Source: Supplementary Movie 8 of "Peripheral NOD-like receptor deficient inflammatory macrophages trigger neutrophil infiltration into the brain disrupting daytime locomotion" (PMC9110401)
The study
The authors use zebrafish larvae mutant for nlrc3l, a NOD-like receptor gene, to ask whether immune cell dysfunction affects the brain and daily swimming. Earlier work had shown that these mutants have abnormally activated macrophages and lack microglia, the macrophages that reside in the brain.

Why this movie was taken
It is part of the examination of neutrophils in and around the mutant brain at the age when swimming was tracked. It shows one living nlrc3l mutant at 6 days post-fertilization, in a single panel. Neutrophils carry lyz:GFP (green; may look yellow where overlapping red) and neurons carry nbt:dsRed (red). The grey-white signal is not explained; it may be transmitted light. Each frame is a confocal maximum projection of 25 slices through 50 µm, covering the region between the tectum and ventral diencephalon, so depth is flattened. 40x objective, one scan every 30 s for about 40 min; clock at top left in minutes:seconds. Scale bar 50 µm. Individual brain structures are not labelled in the frames.

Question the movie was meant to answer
Where are neutrophils relative to the neurons in this mutant brain region, and how do they behave over time?

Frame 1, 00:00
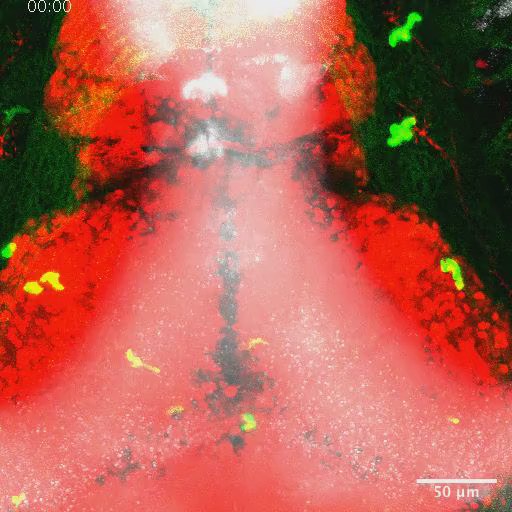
This is the brain of a living 6-day larva, where nbt:dsRed marks densely packed neurons on both sides of a dark midline, probably the ventricle or a neuron-poor seam. The narrower front region is probably the telencephalon, called the forebrain here, and the broader region behind it is probably diencephalon near the midline flanked by optic tectum (midbrain). Sparse dsRed fibres in the surrounding head tissue look like peripheral nerve processes. lyz:GFP marks neutrophils, which crawl by pushing out actin-rich protrusions at the front and contracting the rear. In healthy larvae, neutrophils patrol mainly blood and peripheral tissue and are scarce in the brain, where microglia are the resident phagocytes. This nlrc3l mutant lacks microglia and has abnormally activated macrophages, so inflammatory signals could be drawing neutrophils in; the recording tests where they are and whether they move.

Already, about a dozen neutrophils or neutrophil fragments are scattered across the region. Two bright, lobed cells lie outside the neuronal tissue, one beside a nerve fibre, while others sit at its margin or overlap it, including near the midline. One overlapping cell is stretched with a thin tail, a shape that suggests crawling, though motion cannot be judged yet. Because 50 µm of depth is flattened, overlap alone does not separate neutrophils among neurons from those in vessels or brain coverings.

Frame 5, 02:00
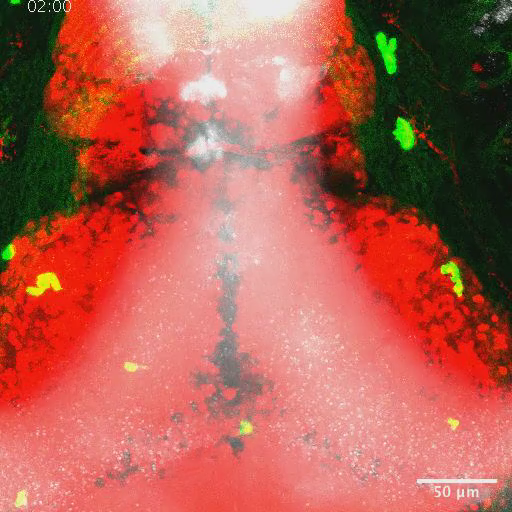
The neutrophils are travelling in two ways. The upper cell outside the brain crawls about 18 µm toward the rear of the field in two minutes, elongating and forking as it goes, a pace typical of amoeboid migration. The neutrophil beside the nerve fibre rounds up and changes its lobes but stays put, probing locally.

Other cells move far too fast to crawl. At 00:30 a row of lyz:GFP spots spans roughly 60 µm along the front margin of the broad neuronal region, then is gone by 01:00. This is probably one neutrophil carried in blood and caught in successive optical slices, though several cells in a row would look similar. A rounded cell near the midline also appears for a single scan at 01:00. So some overlap with neurons probably reflects vessels, not tissue entry.

Within the neuronal region, the tailed cell draws in its long extension, and two lateral lobes join, either one cell with a thin waist or two touching. Two faint cells near the midline disappear, probably leaving the imaged depth or carried off.

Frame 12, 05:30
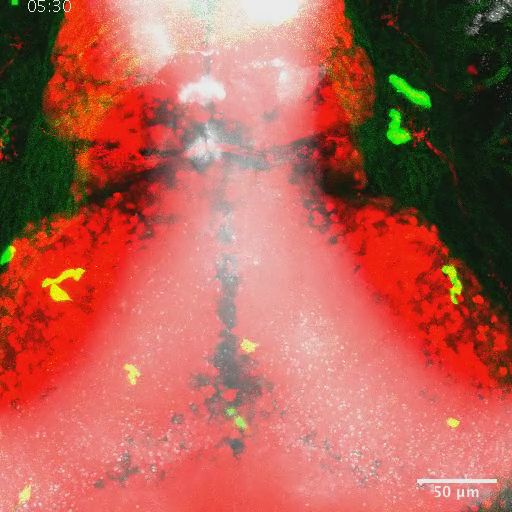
The neutrophils are crawling steadily, each searching its own surroundings rather than converging on one site. Outside the brain, the upper cell spreads a broad leading edge by 03:00, then turns away from the brain and stretches out behind it, covering about 27 µm at roughly 8 µm/min. Its neighbour still stays by the branched end of the nerve fibre, rounding up and then pushing out a new lobe at 05:30; nothing shows whether it senses the nerve.

Over the lateral neurons, one neutrophil splits its front into two arms by 04:00 while shifting about 10 µm toward the midline. Such branching is typical of neutrophils testing competing paths through tight tissue, here probably gaps between neurons, although flattened depth leaves a surface position possible. The opposite marginal cell barely moves.

Near the midline, a neutrophil emerges gradually from 03:00 and persists, which suggests crawling into the imaged depth rather than blood flow. The more posterior one draws into two linked or adjacent lobes.

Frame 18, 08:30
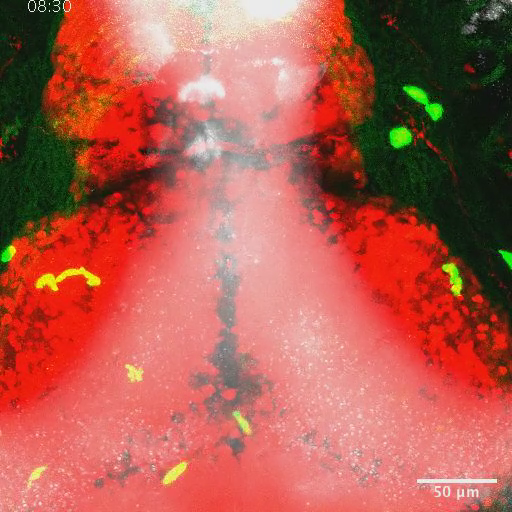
The neutrophils keep crawling on separate paths, and several change shape as if working through tight spaces. Over the lateral neurons, the branched outline withdraws its thick lobe while its inner arm lengthens toward the midline. By 08:30 it spans about 40 µm as two ends joined by a thin bridge. This could be one stretched neutrophil whose front advances before the rear lets go, but two lobes joined here at the start and the outline is larger than most single cells nearby, so two touching neutrophils are at least as likely.

Outside the brain, the upper neutrophil slows to roughly 4 µm/min and pinches into an hourglass, probably pushing its body through a constriction. Its neighbour cups toward the nerve ending and overlaps its branches at 07:00–07:30, then pulls back and rounds up. This is a brief probe at most, and depth overlap could mimic contact.

Near the midline, one neutrophil fades out over about two minutes, consistent with crawling out of the imaged depth. The two posterior lobes merge into a rod, favouring a single cell. A smooth, elongated neutrophil farther back appears only at 08:30, suggesting rapid arrival, perhaps in a vessel.

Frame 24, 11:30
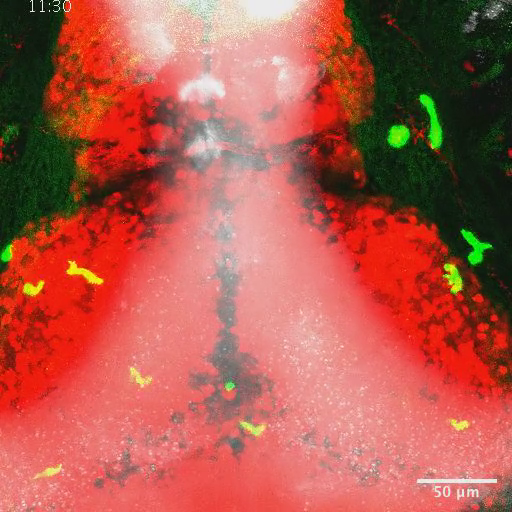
The neutrophils continue along independent routes, and two traffic modes separate clearly. Outside the brain, the upper cell pulls out of its hourglass by 09:00 and advances its front about 19 µm, reaching the nerve fibre by 11:30. Its neighbour pushes a lobe toward the nerve branches around 10:00, then withdraws it. A third neutrophil crawls in toward the brain margin, spreads a broad front at 11:00 and forks short of the neurons. The nearby marginal cell puts out finger-like protrusions without advancing, probably sampling gaps around it.

Over the lateral neurons, the thin bridge breaks at 09:00–09:30 and both ends then keep reshaping independently at similar size, which favours two neutrophils that had been touching.

The smooth posterior cell seems to jump over 30 µm by 09:00, then vanishes, and several spots flash for a single scan at 11:00; both suggest blood transport. One spot in the midline seam also appears at 11:00 but is still there at 11:30, so it is not flowing freely. Far back and to the side, the dim speck present since the start is lost by 08:30, then returns larger from 10:30, probably a cell dipping out of the imaged depth and crawling back in.

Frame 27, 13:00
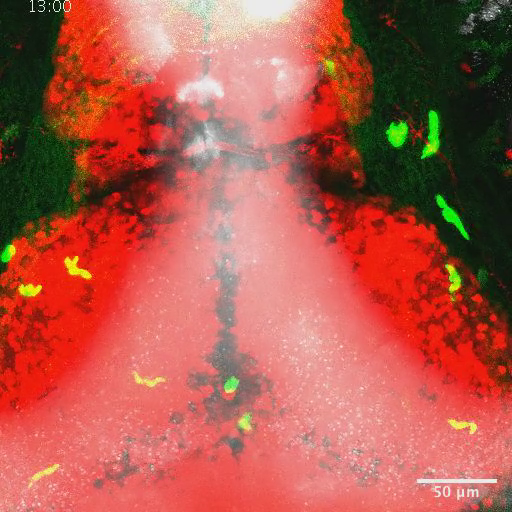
The most active neutrophil is now skirting the brain rather than entering it. After forking short of the neurons, it commits to its forward arm: it stretches to about 35 µm by 12:00 while the side branch shrinks, then pulls its rear in and travels roughly 25 µm toward the forebrain, about 16 µm/min. Collapse of a losing branch fits competition between fronts for actin polymerisation. Its path follows the brain margin and roughly parallels the nerve fibre, perhaps using a shared tissue plane.

The upper neutrophil shortens against the fibre and pushes a small foot across or over it, while its rounded neighbour only reshapes its lobes. The neutrophils overlapping neurons bend or lengthen with little displacement, and the lateral pair stays separate.

The midline spot persists and roughly doubles in area, so it is probably a cell crawling into depth or lodged in a vessel, not freely flowing. Another faint cell appears gradually over the forebrain's outer neurons from 12:30.

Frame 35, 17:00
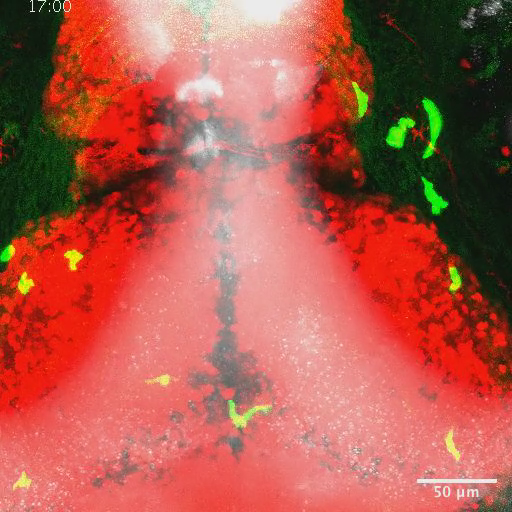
The neutrophils are crawling and switching direction, and one reverses completely. The cell skirting the brain keeps going until about 16:00, its front advancing roughly 40 µm (about 14 µm/min) until, in projection, it comes within about 2 µm of the nerve-associated neutrophil at 15:30. That front then thins and withdraws while the former rear broadens and forks back the way it came. The front's actin machinery and the contractile rear have probably swapped ends, as neutrophils in other tissues do when they meet an obstacle or lose a cue; here the near-touch could be the obstacle, though nothing shows it was the cause.

The faint forebrain cell was indeed crawling into depth: it brightens over neurons, branches by 15:00, then travels to the outer margin and stretches along it, about 29 µm in all. The midline cell, too, elongates posteriorly, supporting crawling over lodging. By 15:30–16:30 it meets or overlaps its neighbour, ending in a continuous V shape; projection cannot separate contact from crossing.

The nerve-associated pair keeps probing locally, and the more posterior cells turn or shift about 15 µm. A compact cell over the diencephalon or adjoining tectum, seen only at 13:30, is probably blood-borne.

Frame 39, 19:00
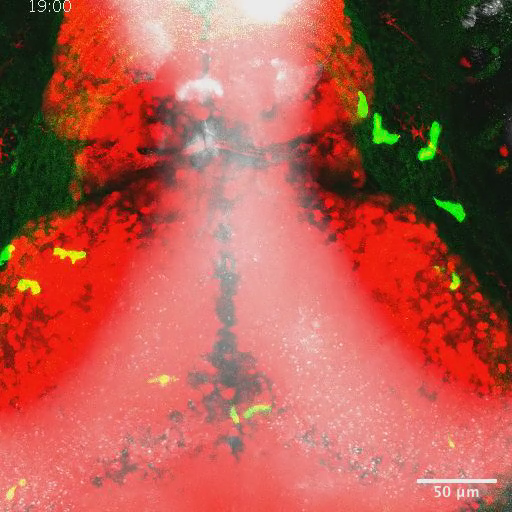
The nerve-associated neutrophil has finally left its post. It withdraws the lobe touching the nerve branches by 17:30, then shifts about 11 µm toward the brain and raises a new arm along the margin. Its long stay therefore looks like a pause in searching rather than firm attachment. The upper neutrophil pulls in its far end, shortening from about 38 to 26 µm while its foot across the fibre swells. It may be contracting its rear to squeeze over the fibre, or only gathering its body before choosing a new direction.

The reversed cell does not simply retrace its path: one fork takes over and it crawls outward and rearward, away from the margin, at roughly 7 µm/min.

Near the midline, the V separates by 18:30, favouring two neutrophils that touched or crossed, although a thin bridge could have dimmed. One posterior cell shrinks gradually to a speck, probably crawling out of the imaged depth. Over the lateral neurons, one cell stretches to about 20 µm with several small protrusions, still sampling gaps.

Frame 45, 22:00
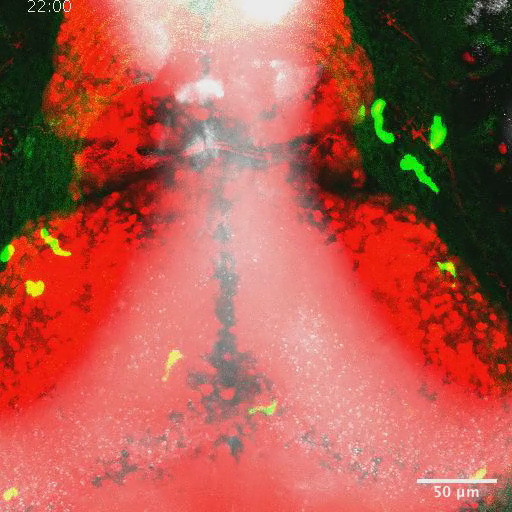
The most mobile neutrophil changes its mind again. After stalling until about 19:30, it pushes out a new front toward the forebrain and travels roughly 30 µm by 22:00, about 12 µm/min once moving. The front broadens as the rear narrows to a tail, so the cell has repolarised, heading toward the nerve-associated pair. Repeated reversals fit local searching better than a strong stable cue, though swarming elsewhere can also begin this way.

The pair does not clearly advance to meet it. One cell first extends, then withdraws its foot near the nerve branches while its margin-directed arm swells. The upper cell rounds up to about 19 µm at 21:00, retracts its lower foot and gathers its body on the outer side, so it was reorganising rather than squeezing across the fibre.

At the lateral brain margin on the same side, a small lobe grows as its neighbour shrinks, probably cytoplasm flowing forward through a narrow gap. On the other side, the inner cell of the lateral pair creeps about 12 µm toward the brain margin. The forebrain-margin cell and a midline cell shrink gradually, consistent with leaving the imaged depth.

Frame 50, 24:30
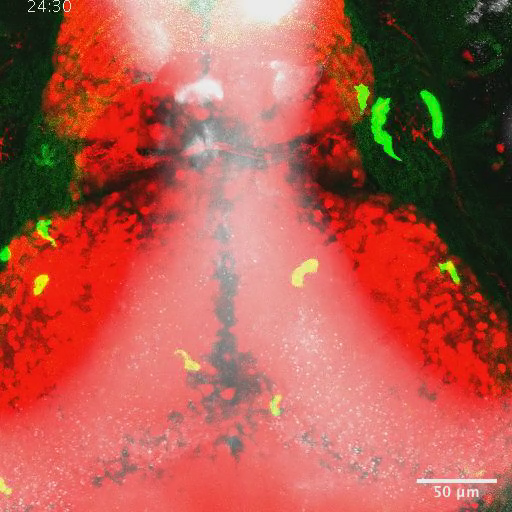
The mobile neutrophil has now reached the cell beside the nerve, turning separate searches into a small local gathering. Keeping its front toward the forebrain, it draws its tail forward about 30 µm (roughly 12 µm/min), and from 24:00 the two outlines run together. This may be contact or overlap in depth. Its partner first withdraws its near end and points away, so mutual attraction is not evident. Neutrophils elsewhere swarm by relaying signals such as LTB4 [PMC8298094], but here the upper neutrophil pulls off the nerve fibre and slides forward, arguing against a strong shared cue.

The forebrain-margin cell, separate from both, brightens again from 22:30 and sprouts points, so it had only dipped toward the edge of the imaged depth. On the opposite side, the inner cell of the lateral pair crawls on to the front edge of the tectum. Over the diencephalon or adjoining tectum, neutrophils appear at 22:30 and 23:00 about 25 µm apart, vanish, and another appears at 24:30, probably blood-borne traffic. Near the midline, one crawling cell swings its body toward the seam, leaving a thin tail behind.

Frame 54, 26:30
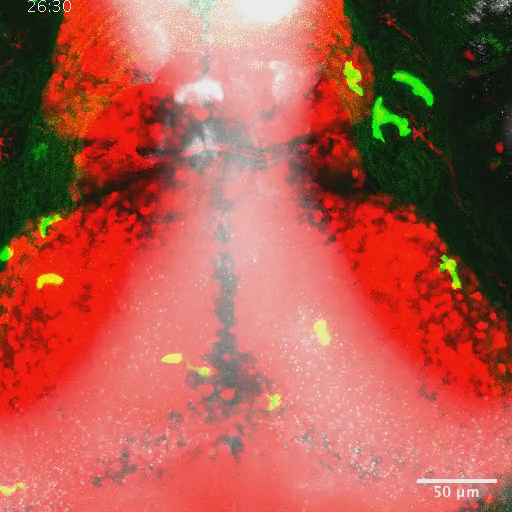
The gathering beside the nerve persists, because the two neutrophils that met stay joined in one outline roughly as large as both together. The cell now extending over the forebrain neurons is a different one, the marginal cell that had stayed beside them: it shifts about 13 µm forward and inward, overlapping nbt:dsRed neurons, so it could be entering the tissue or crawling over its surface.

The joined outline first extends forward along the margin, but a bulge on its side at 25:00 grows into an arm that reaches the edge of the nerve branches by 26:30, at roughly 9 µm/min, while its forward tip retracts and its tail shortens. Which of the two cells owns that arm cannot be told. The upper neutrophil glides about 20 µm, curving toward the forebrain.

Over the diencephalon or adjoining tectum, the cell seen at 24:30 jumps about 20 µm in one scan, then vanishes, too fast for these crawlers and consistent with rolling or slow carriage in a vessel. Another appears farther back at 26:00 and holds its position, perhaps briefly arrested, while others flash for one scan outside the tectum at 25:30 and near the midline at 26:30. The tailed midline neutrophil inches toward the seam.

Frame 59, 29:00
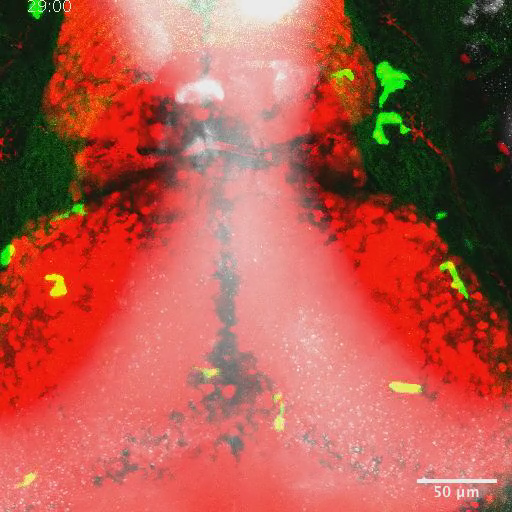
The neutrophils beside the nerve regroup, and the joined pair begins to come apart. An upper lobe pinches off after 28:00 and stretches forward at 28:30, bridging to the upper neutrophil, whose front has curved to the brain margin. By 29:00 that lobe is continuous with the upper cell, while the remaining C-shaped cell withdraws from, then again reaches toward, the nerve. So one neutrophil has probably swapped partners, though overlap in depth could look similar.

The neutrophil on the forebrain edge moves slightly inward and shrinks, consistent with going deeper, though tissue entry remains unproven. On the opposite side, the cell from the lateral pair that had reached the front edge of the tectum flattens along it and travels about 20 µm toward the forebrain, at 8 µm/min, while the cell at the field edge stays put. Another neutrophil crawls into view outside the forebrain on that side from 28:00.

The cell held over the diencephalon or adjoining tectum stays until 27:30 and is gone by 28:00, supporting brief arrest in a vessel. A smooth rod appearing elsewhere at 29:00 is probably blood-borne. Near the midline, a posterior crawler stretches into two lobes joined by a thin neck, probably squeezing through a gap.

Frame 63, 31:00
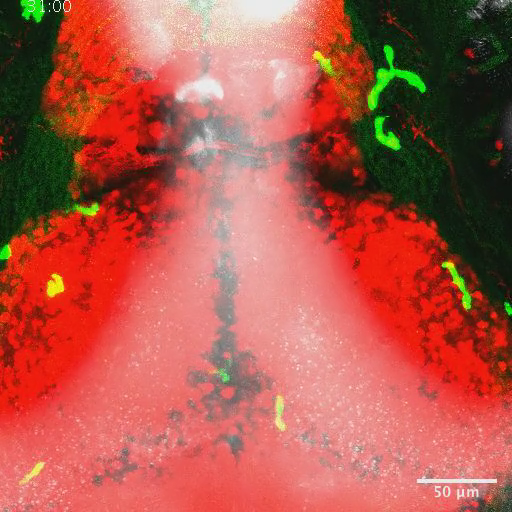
The neutrophils beside the forebrain now pull in several directions at once. The joined outline first bristles with short points, then by 31:00 resolves into three arms: one forward, one outward about 22 µm and one along the brain margin. Its area is about twice that of a single neighbour, so it is more likely two neutrophils still touching than one cell with competing fronts. The C-shaped neighbour withdraws its arm from the nerve branches by 30:00 and extends its opposite end rearward, again a brief probe.

The forebrain-edge neutrophil keeps crawling inward. It forks at 30:00, then its trailing arm shortens as the body shifts about 14 µm toward the midline, near 7 µm/min. It brightens again, so its earlier shrinkage was not lasting loss from the imaged depth; it now lies well over neurons, but flattened depth still cannot prove entry.

The smooth rod is gone by 29:30, fitting blood transport. Near the midline, the crawler extends into the neuron-poor seam and draws its body in. On the side opposite the nerve, the cell from the lateral pair follows the tectal edge. On the nerve side, a new neutrophil reaches the field edge outside the tectum at 31:00.

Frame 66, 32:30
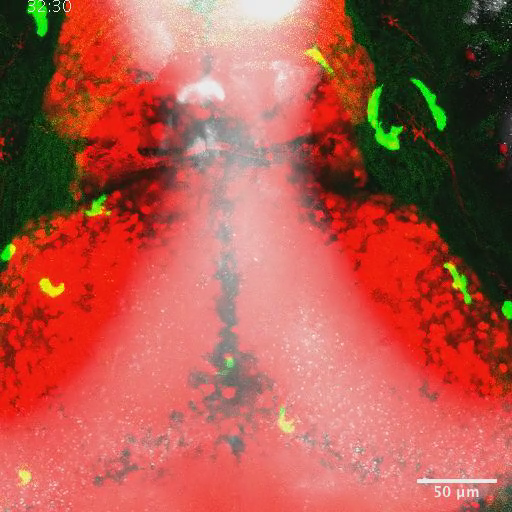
The gathering beside the forebrain comes apart and re-forms with a different partner. The forward arm collapses by 31:30, and by 32:00 the three-armed outline has split cleanly, so it was most likely two neutrophils in contact or overlapping, not one cell with competing fronts. The outer cell turns back toward the nerve fibre, its front advancing about 26 µm (roughly 17 µm/min) while its rear pulls free. The other cell slides rearward along the brain margin and meets or overlaps the C-shaped neighbour by 32:00. That neighbour pushes another short, forked lobe toward the nerve branches while its body stays put. Swapping partners while one cell leaves at speed again argues against stable swarming.

The neutrophil over forebrain neurons broadens its inner end and trails a thin tail, edging toward the midline. On the opposite side, the cell following the tectal edge sprouts several points as it advances about 7 µm, probably testing gaps. In the midline seam, the crawler gathers into a compact body slightly farther forward. No obvious blood-borne flashes appear.

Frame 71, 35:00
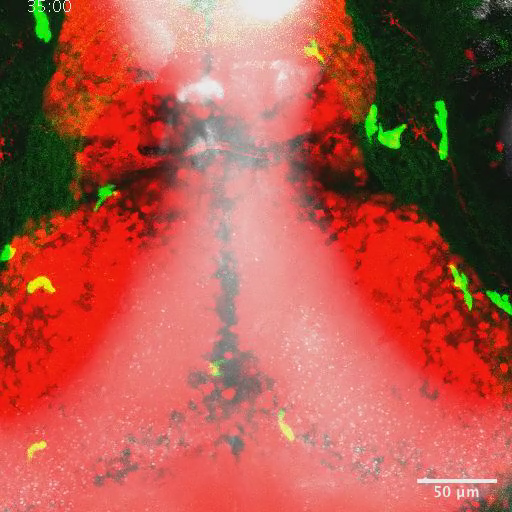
The neutrophils keep searching independently, and the forebrain gathering has loosened again. The outer cell first shortens and thickens, then lengthens again from 34:00 to overlap the nerve fibre; over the whole interval its front advances about 18 µm rearward (roughly 7 µm/min, under half its earlier pace). The marginal cell loosens from its C-shaped neighbour at 33:00, is clear of it by 34:00 and draws in its forward end, although the two nearly touch again at 35:00. The neighbour thickens its lobe and tapers it toward the nerve branches without clearly reaching them, another probe from a parked body.

Over forebrain neurons, the neutrophil stops advancing and branches, probably testing paths. On the opposite side, the cell at the tectal edge resolves the competition among its points: it becomes a rod by 33:30, then a broad front trailing a thin tail, shifting about 9 µm. The seam crawler stretches sideways and moves about 10 µm back toward the side it came from, so it turns around inside the seam rather than crossing it, at least in projection. A posterior cell crawls about 19 µm forward. One spot seen only at 34:30 is probably blood-borne.

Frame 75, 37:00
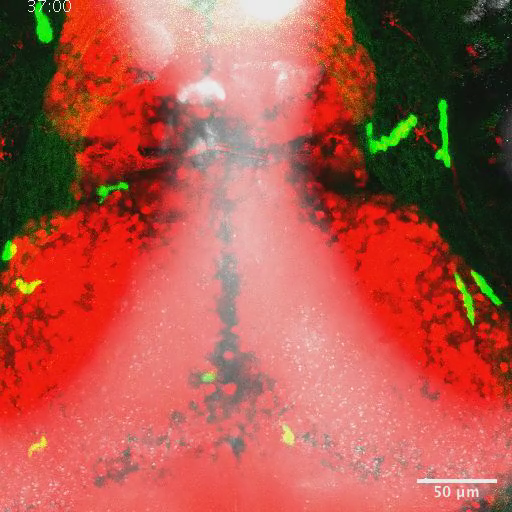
The neutrophils are still choosing directions individually, most plainly at the lateral midbrain, where two elongated cells slide past each other. The outer one advances about 17 µm toward the forebrain by 36:30, while its neighbour over neurons moves rearward, its leading tip by about 11 µm. Opposite travel so close together argues against one strong local gradient.

Beside the forebrain, the C-shaped cell swells its nerve-directed lobe beyond a narrow waist at 36:00, then straightens into a rod about 35 µm long by 37:00, probably as contents flow forward through a constriction. Its front reaches the edge of the nerve branches, so this probe is now moving the body. The marginal cell thins and its lower end joins the rod's rear, as contact or overlap. The outer cell stays stretched along the fibre.

The neutrophil over forebrain neurons shrinks and is lost by 36:00, probably leaving the imaged depth. On the opposite side, the marginal crawler stretches about 9 µm inward along the forebrain–midbrain boundary, perhaps using that groove as a path.

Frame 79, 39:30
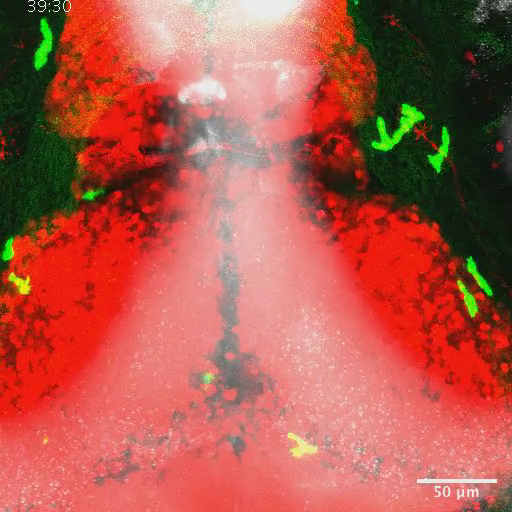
The neutrophils end the recording still searching, with several abandoning the routes they had just taken. At the forebrain–midbrain boundary, the crawler withdraws its inward arm and shifts about 13 µm outward (roughly 5 µm/min), so that groove was tested rather than followed. On the same side, a cell crawls about 17 µm rearward along the forebrain.

Beside the nerve, the outer cell's rear draws in, shortening it from about 41 to 29 µm while its front broadens near the fibre but barely advances. The rod's front flattens against the nerve branches with little forward movement. The marginal arm thins, then thickens while still joined to the rod, so one cell or two in contact both remain possible.

At the lateral midbrain, the outer cell gains about 9 µm, while its neighbour shortens and stops moving rearward. One posterior neutrophil extends outward and forks; another dwindles to a speck, probably leaving the imaged depth. Across the movie, neutrophils move around and over neurons without lasting convergence, although entry into brain tissue remains unproven.

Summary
Neutrophils in this nlrc3l mutant travel in two ways. Most crawl by extending one or more fronts, selecting one and contracting the rear; others are probably carried in blood, appearing for only a scan or two (00:30, 01:00, 13:30, 22:30–23:00). About a dozen lyz:GFP cells or fragments are visible at both 00:00 and 39:30, so there is no clear build-up. Crawling cells move at about 4–17 µm/min, often changing course: the cell skirting the brain reversed at about 16:00, after coming within about 2 µm of another neutrophil, and again after 19:30. Beside the forebrain, cells met from 24:00 and swapped partners until 35:00 without swarming.

Two slower journeys run through the movie. One cell of the lateral pair crosses the tectal neurons in projection, reaches their front edge by about 24:30 and follows it to the boundary with the forebrain by 35:00. Another crawler enters the midline seam by 31:00, turns and lies back on the side it came from at 39:30.

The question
The movie answers this partly. Neutrophils lie outside the brain near nerve fibres, along its margin, and over nbt:dsRed neurons of the presumed telencephalon, diencephalon and tectum, including near the midline (00:00, 11:30, 22:00, 31:00, 39:30). Their behaviour is clear: most crawl, branch, turn and touch or overlap briefly, without lasting convergence. Entry into brain tissue is not settled. One cell emerges gradually over forebrain neurons from 12:30, moves to their margin, and crawls back over them from 25:00 to lie well inside their outline by 31:00; it and the lateral pair are the strongest candidates. The 50 µm projection and unlabelled vessels still leave surface or vascular positions possible. This movie shows one mutant and cannot by itself tie the distribution to the mutation. Companion recordings at 5 days point that way, with several neutrophils in the head region behind the eyes of a mutant and none there in a heterozygous sibling, but each shows only one larva.

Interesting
1. Neutrophils repeatedly reach toward and retreat from one branched nerve ending (07:00–07:30, 10:00, 14:00, 26:30, 37:00–39:30). The ending could release a cue, or share a tissue route with them. I am confident of the proximity, but not of contact or attraction. Single-plane imaging and laser ablation of the nerve, with a distant ablation to control for wounding, would test this.

2. One probable blood-borne neutrophil holds its place over the diencephalon or adjoining tectum from 26:00 to 27:30, then is gone by 28:00. Brain vessels might be inflamed and adhesive, or merely narrow. My confidence is moderate for arrest and low for its cause. A kdrl-driven vessel reporter, faster imaging and sibling controls would help.

3. One marginal cell, cut by the field edge, stays put for 40 minutes while neighbours roam. It could be feeding, adherent or unhealthy. I am fairly sure it is stationary, though replacement between scans is possible. Photoconversion would track it, and labelled debris and a death marker would separate the explanations.

